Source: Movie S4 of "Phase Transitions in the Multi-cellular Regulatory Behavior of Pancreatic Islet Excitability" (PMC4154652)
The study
The authors study how electrical coupling between beta-cells shapes the activity of whole mouse pancreatic islets. They vary the fraction of beta-cells carrying an altered K-ATP channel, image calcium in isolated islets and compare the data with network models.

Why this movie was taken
It is one of four example islets with different fractions of mutant cells; this one is from the high-fraction group (roughly more than 20-25% of cells). Tamoxifen-induced beta-cells express Kir6.2[ΔN30,K185Q], an ATP-insensitive, over-active K-ATP subunit, with GFP; GFP is not shown as a separate colour. The islet is at 20 mM glucose, 37°C, in a microfluidic device, loaded with FuraRed (grey), which gets DIMMER when intracellular free calcium rises. Single panel, spinning-disk confocal, 40x objective, acquired at 1 frame per second; 150 frames, played at x20. It is not stated whether each movie frame is one acquired frame. No clock or scale bar is visible in the frames supplied.

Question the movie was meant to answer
Does FuraRed brightness change over time in this islet and, if so, in which cells and with what timing relative to each other?

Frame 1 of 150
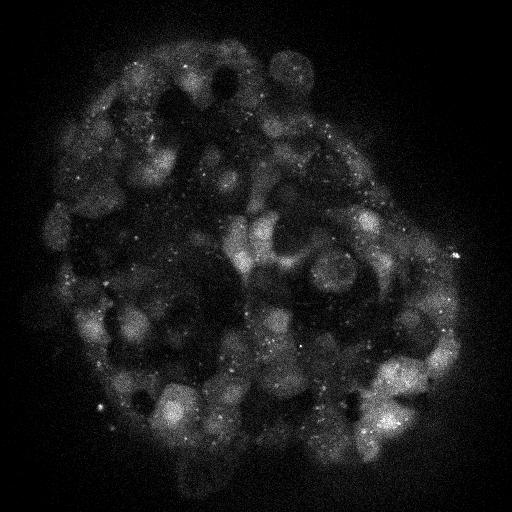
This isolated mouse islet is an electrically coupled community, mostly beta-cells, with alpha- and delta-cells usually concentrated at the mouse islet's rim. In a normal beta-cell, glucose metabolism raises ATP, which closes K-ATP channels. The membrane depolarises, voltage-gated calcium channels open, and the calcium that enters triggers insulin release. Connexin36 gap junctions share current between neighbours, so at high glucose normal islets typically show coordinated calcium oscillations.

Here, over a fifth or so of the cells probably carry K-ATP channels that ATP cannot close. Their potassium current should hold them hyperpolarised and, through the junctions, also drain depolarising current from normal neighbours. At 20 mM glucose normal cells have every metabolic reason to fire, so the experiment asks whether the mutant minority silences them, or whether some cells escape.

At this moment FuraRed is very uneven: strongly fluorescent cells sit along the islet edge and in a small central cluster, while much of the interior is dim. Dim cells could have high calcium, but poor dye penetration, depth or vascular spaces could explain them equally well, and bright cells may be quiet or simply well loaded. One frame therefore cannot reveal activity or identify mutant cells; only dimming and recovery within the same cell can.

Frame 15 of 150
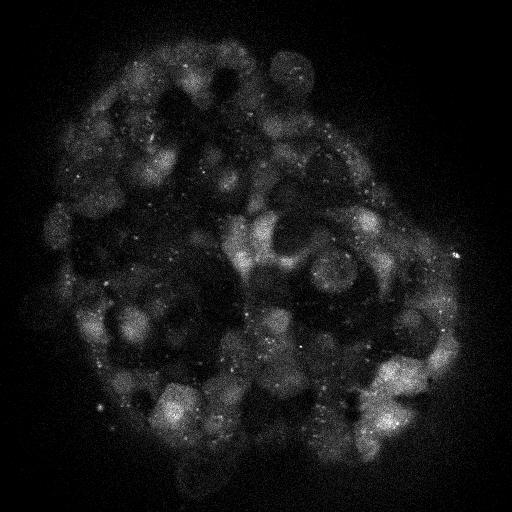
The islet gives no cell-sized calcium response over this stretch. The well-loaded cells at the rim and in the central cluster stay steady apart from an overall loss of about 7% of the FuraRed signal, which is spread across the islet and is most simply bleaching. The one brief exception is a patch smaller than a cell at the islet edge, which dims by about a fifth in frame 13 alone and recovers. That is the direction of a calcium rise, but it is too small and brief to assign.

This quiet fits cells held hyperpolarised: the ATP-insensitive channels would keep passing potassium current, and gap junctions would extend that clamp to normal neighbours, so voltage-gated calcium channels stay shut. It does not prove silence, because a cell on a sustained high-calcium plateau would also look constant, and FuraRed intensity alone gives no absolute level.

The interval lasts about 14 seconds if each frame is one acquired second. The study's control islet dims and recovers as a whole about every twelve frames, so a normal rhythm should already have shown one cycle here. A slower cycle could still be between phases.

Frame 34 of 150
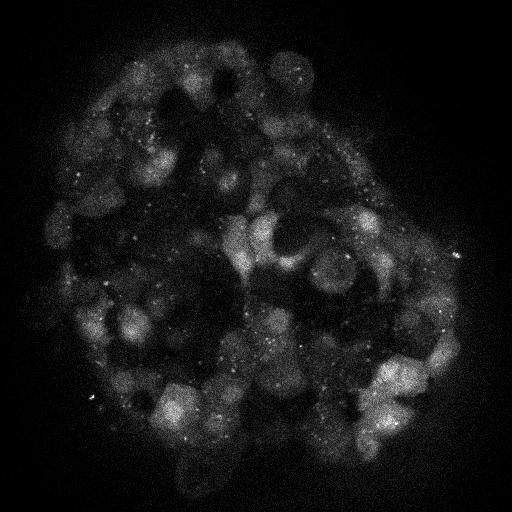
The islet begins to show small, scattered calcium signals, though nothing coordinated. A band of dim tissue capping the rounded cell loses about 15-20% of its FuraRed signal from frame 27 to 33 and recovers at once, and a poorly stained patch on the rounded cell's other side dips by a similar amount around frames 31-33. A small patch at a distant stretch of the islet edge dims briefly at frame 30. Meanwhile the central cluster, the rounded cell and the bright rim cells stay steady.

Dimming with recovery in place, without any change of outline, is what a local calcium rise would look like, but each patch is smaller than a typical cell profile, so a thin process or a cell cut near its edge is a likely source. The staggered timing suggests separate local sites or a weakly linked pathway, not a shared network rhythm.

About 33 seconds have passed if each frame is one second, and the control islet would have completed more than two islet-wide cycles. Their absence fits mutant potassium current keeping most of the coupled network below the threshold for calcium entry, while a few sites may escape it. A steady plateau in the quiet cells remains possible.

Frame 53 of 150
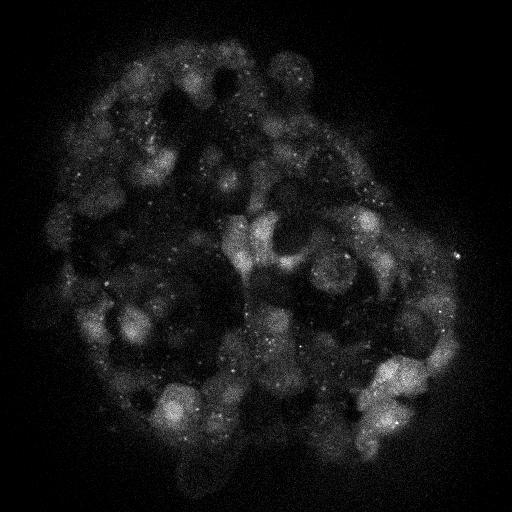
A dim cell just below the central cluster now gives a brief calcium transient. Its FuraRed signal starts to fall at frame 34, is down by about a third at frame 35, and is recovering at 36. The brighter central cells touching it do not change, so the rise stays within one cell profile.

In frame 53 a second site starts: a moderately stained rim cell beside the large polygonal rim cell, together with dim tissue just behind that polygonal cell, loses about a fifth of its signal. The polygonal cell itself stays constant, which argues against a focus or lamp change.

Voltage-gated calcium entry during a short depolarisation would act this fast and clear within a second or two, so some cells can still fire at 20 mM glucose. Most of the islet does not follow over about 52 seconds, if each frame is one second, and this fits a network in which mutant K-ATP current absorbs most of the depolarising current. Whether the firing cells are normal beta-cells, or delta- or alpha-cells outside the Connexin36 network, cannot be told without markers.

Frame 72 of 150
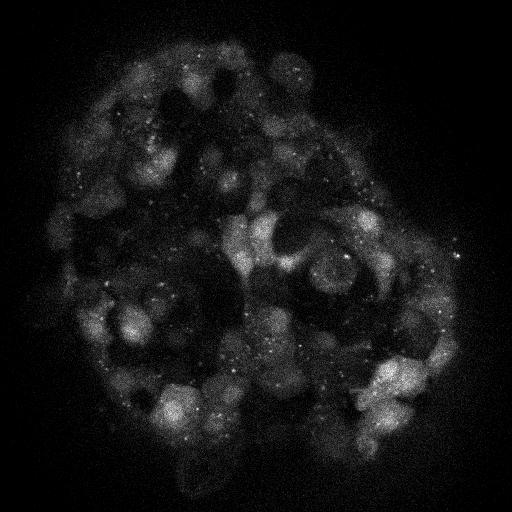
The calcium rise beside the polygonal rim cell now passes to neighbours. At frame 54 the rim cell that dimmed first has almost recovered, while cells on the polygonal cell's other side lose about 14-27% of their FuraRed signal. At frame 55 a dim interior cell dips slightly, and then the group is quiet again. The signal has crossed about two cell widths in one frame, and the polygonal cell, which the group surrounds, does not join.

Ordered firing of adjacent cells is what gap junctions would produce if one depolarised cell brought its neighbours to threshold, though a released messenger could also link them. It dies out within the group, as expected if surrounding cells carry enough mutant K-ATP conductance to absorb the current. The polygonal cell could be a clamped mutant, a poorly coupled cell or another cell type.

A faint cell elsewhere near the rim dims by about a fifth at frame 58, and the small edge patch dims again at frames 56-59, without the rest of the islet. In the bright rim group the upper cell is steady and the lower one fades by about 6% without recovery, more like focus and bleaching than calcium.

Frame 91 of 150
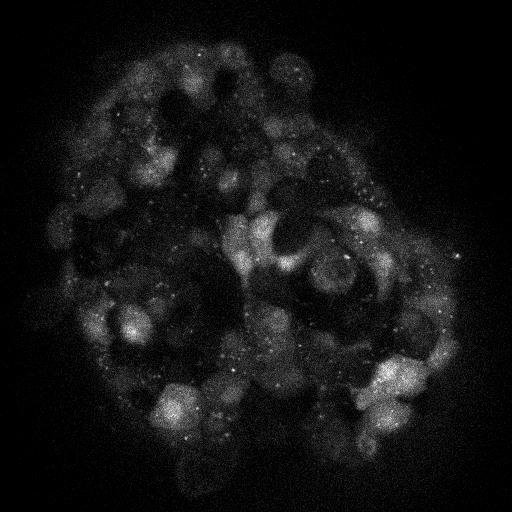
The group around the polygonal rim cell fires again at the end of this stretch, after more than 30 quiet frames. Dim tissue just behind the polygonal cell loses about 23% of its FuraRed signal at frame 90. At frame 91 the rim cell on one side falls by about 35% and a cell on the other side by about 30%. The remaining cells that responded at frame 54 stay steady, as does the polygonal cell, so the path differs from the last time. The specks in these cells stay bright while the diffuse signal dims, which fits a calcium change in the cytosol and not a shift of the tissue.

Changing membership suggests that these cells sit near threshold, and that whether a neighbour follows depends on its state at that moment. Normal beta-cells receiving high glucose but loaded by mutant neighbours would probably behave this way. The rest of the network stays quiet.

Separately, the faint cells and the small ring-shaped cell next to the bright rim group fade steadily by about a quarter, while a cell near the opposite rim slowly brightens. These trends show no recovery, and slow movement through the focal plane with bleaching is the likelier cause.

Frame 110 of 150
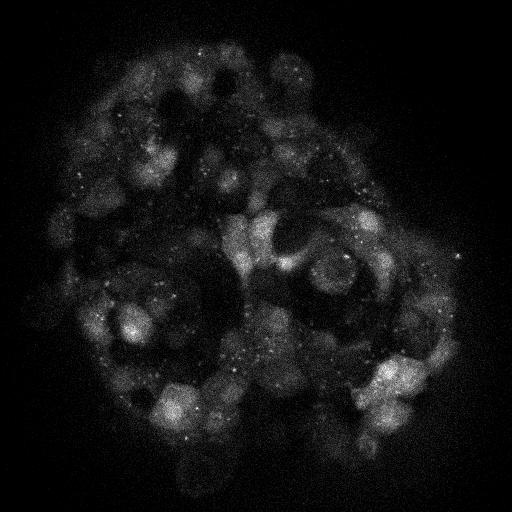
A single bright rim cell gives a clear calcium transient of its own. The lower of the two large bright rim cells loses about a third of its FuraRed signal at frame 95, is within 10% of its level at frame 96 and has recovered by 97. The upper bright cell pressed against it does not change, and the ring-shaped cell below it shows no matching dip. Before that, the cells that fired at frame 91 beside the polygonal cell return to their resting brightness over about two frames.

The spike shows that this cell can admit calcium and was not sitting on a saturated high-calcium plateau. Its isolation means the current did not bring its neighbour to threshold. The neighbour may be a mutant that absorbs the current, the two may be poorly coupled, or the firing cell may be an alpha- or delta-cell outside the beta-cell network.

The small edge patch dims again around frames 104-107. About 109 seconds have passed if each frame is one second, with only brief, local responses and no islet-wide cycle. Published work on islets with this mutant channel likewise found few calcium transients at high expression when Connexin36 was present, and more of them in more cells when it was absent [PMC5040430].

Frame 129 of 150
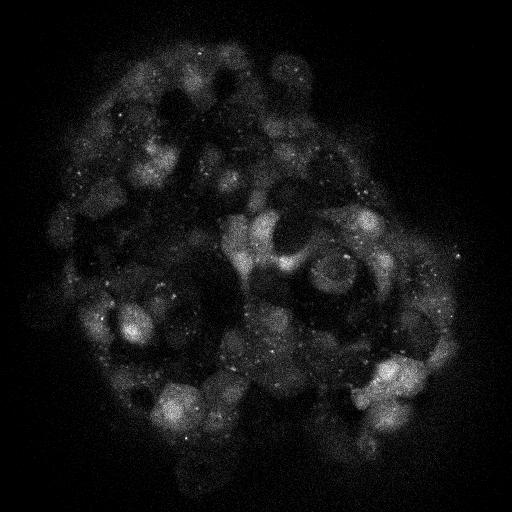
The islet returns to quiet: no cell-sized calcium transient appears in this stretch, and the group around the polygonal rim cell, which fired earlier, holds its FuraRed signal. The central group, the rounded cell and the upper bright rim cell also stay steady apart from slow fading. The small ring-shaped cell keeps its ring outline as it fades, while the cell near the opposite rim goes on brightening, so slow movement through focus continues.

The pause says that firing here is occasional, without the regular drive of a normal islet. A persistent potassium load would leave cells resting below threshold until some fluctuation or current from a neighbour lifts a few of them. Poor health after isolation is now a weak explanation for the cells that fired, because they admitted calcium and cleared it within seconds. It remains possible for cells that have never responded, as does a steady plateau in them. A stimulus that bypasses K-ATP channels, such as high potassium, would test those.

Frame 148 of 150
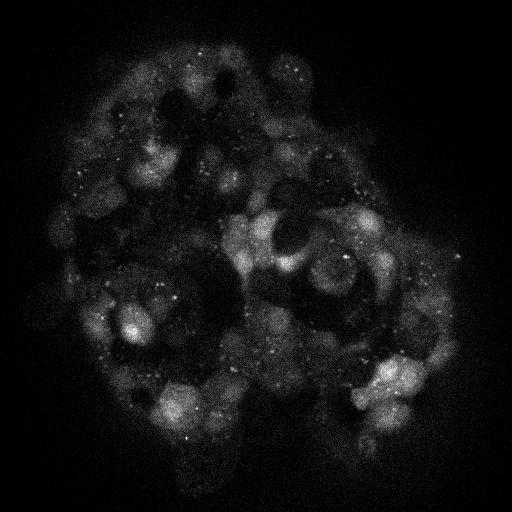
The group around the polygonal rim cell gives the largest calcium response of the movie. At frame 136 the cells on one side of the polygonal cell and the tissue behind it lose about 35-50% of their FuraRed signal together. At frame 137 the rim cell on the other side falls by half and a dim interior cell by about a third, while the first cells begin to recover. Almost all are back by frames 138-139. The response takes in about 7% of the islet profile, and the polygonal cell in its midst again does not change.

The rim cell that led at frame 53 is now among the last, so no fixed pacemaker starts these events. The one-frame delay fits current passing through gap junctions from whichever cell reaches threshold first, though the movie does not report the current itself. Such deep dimming from a bright resting level also means that these cells were resting at low calcium between events.

Over about 147 seconds, if each frame is one second, firing stays confined to small islands while the central group and upper bright rim cell stay silent. This fits a network mostly held below threshold by mutant potassium current, with local groups that can still be recruited. The small edge patch also dims at frames 142-146.

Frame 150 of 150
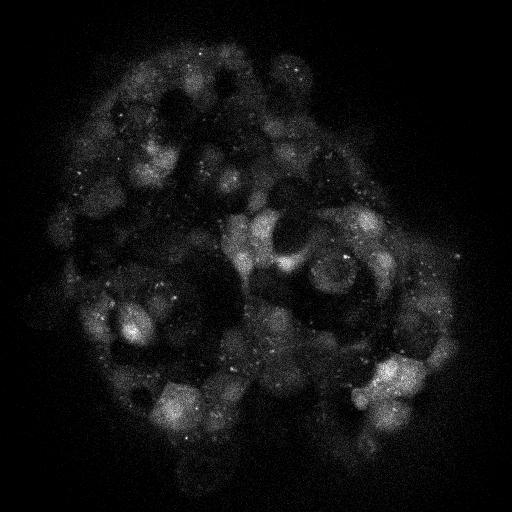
The islet shows no cell-sized calcium event in these last two frames. The group beside the polygonal rim cell, the central group and the bright rim cells hold their FuraRed signal within frame-to-frame flicker, and the small ring-shaped cell keeps its outline, faintly.

The movie therefore ends in the resting state that fills most of it. For its question, FuraRed does change: brief dimming marks calcium rises in a few local cells, sometimes passing to neighbours within about one frame and sometimes confined to a single cell, and never shared by the whole islet. Potassium current from mutant cells, spreading through gap junctions, would probably produce such confinement, but without the GFP signal the firing and silent cells cannot be matched to genotype. A steady plateau remains possible only for cells that never responded.

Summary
In a normal mouse beta-cell, glucose metabolism raises ATP, which closes K-ATP channels. The membrane depolarises and calcium enters. Gap junctions share current, so neighbours influence each other. Here the mutant channels ignore ATP, and their potassium current should hold mutant cells, and probably coupled normal cells, below threshold even at 20 mM glucose.

The islet shows no islet-wide oscillation over about 149 seconds, if each frame is one second, whereas the study's control islet dims and recovers together about every twelve frames. It is not silent, however. Brief calcium transients of one to three frames appear in a few places. A group of about half a dozen cell profiles around a large polygonal rim cell fires at frames 53-55, 90-92 and 136-138, the last with FuraRed dimming by up to half. A dim cell below the central group fires at frame 35, and one bright rim cell fires alone at frame 95. The central group, the upper bright rim cell and the polygonal cell never respond.

Slow trends run underneath. Islet brightness falls by about a fifth, the lower bright rim cell and its ring-shaped neighbour lose roughly half, and a cell near the opposite rim gains about 40%. These do not recover, so bleaching and movement through focus explain them best. Silencing of most of the network by mutant cells is likely but unproven.

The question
Yes, FuraRed changes, in a minority of cells and briefly. Around the polygonal cell the timing is ordered: at frame 53 a rim cell and tissue behind the polygonal cell dim first and cells on its other side follow one frame later. At frame 90 that tissue leads, and cells on both sides follow. At frame 136 the far-side cells lead and the rim cell follows. The order therefore varies, and a response can cross about two cell widths in one frame. The events at frames 35 and 95 are not shared by adjoining bright cells. Nothing synchronises the whole islet.

This pattern matches published islets with high expression of this channel, which showed few transients while Connexin36 was present [PMC5040430]. The deep dimming rules out a saturated calcium plateau in the cells that fired, but not in those that never did. Some poorly stained interior remains hard to score, and without GFP the movie cannot show that mutant cells cause the confinement.

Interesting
1. The polygonal rim cell stays constant while its neighbours fire three times around it. The observation is firm, its meaning is not: the cell could be a clamped mutant, uncoupled, or a different cell type. GFP imaging, insulin and glucagon staining, and dye or current coupling tests would decide.

2. A patch smaller than a typical cell at a distant islet edge dims by about a fifth and recovers several times (near frames 30, 57, 105 and 144). It could be a small cell or process with its own slow rhythm. Confidence is low because it is small and faint. Faster imaging with a brighter calcium sensor would test it.

3. Some central cells are elongated; one sends a thin process between neighbours and another curves around a dark, rounded space. Most mouse delta-cells are elongated with a filopodia-like process [PMC6697679], so these could be delta-cells, and their steadiness would then say little about beta-cells. Stromal or squeezed beta-cells are alternatives. Somatostatin, insulin and vascular staining would test this.

4. A small rounded protrusion emerges gradually from the bright rim group, already distinct by about frame 77, as the adjoining signal fades. A cell coming into focus is likely, and a bleb from a stressed cell less so. Z-stacks with membrane and viability dyes would decide.

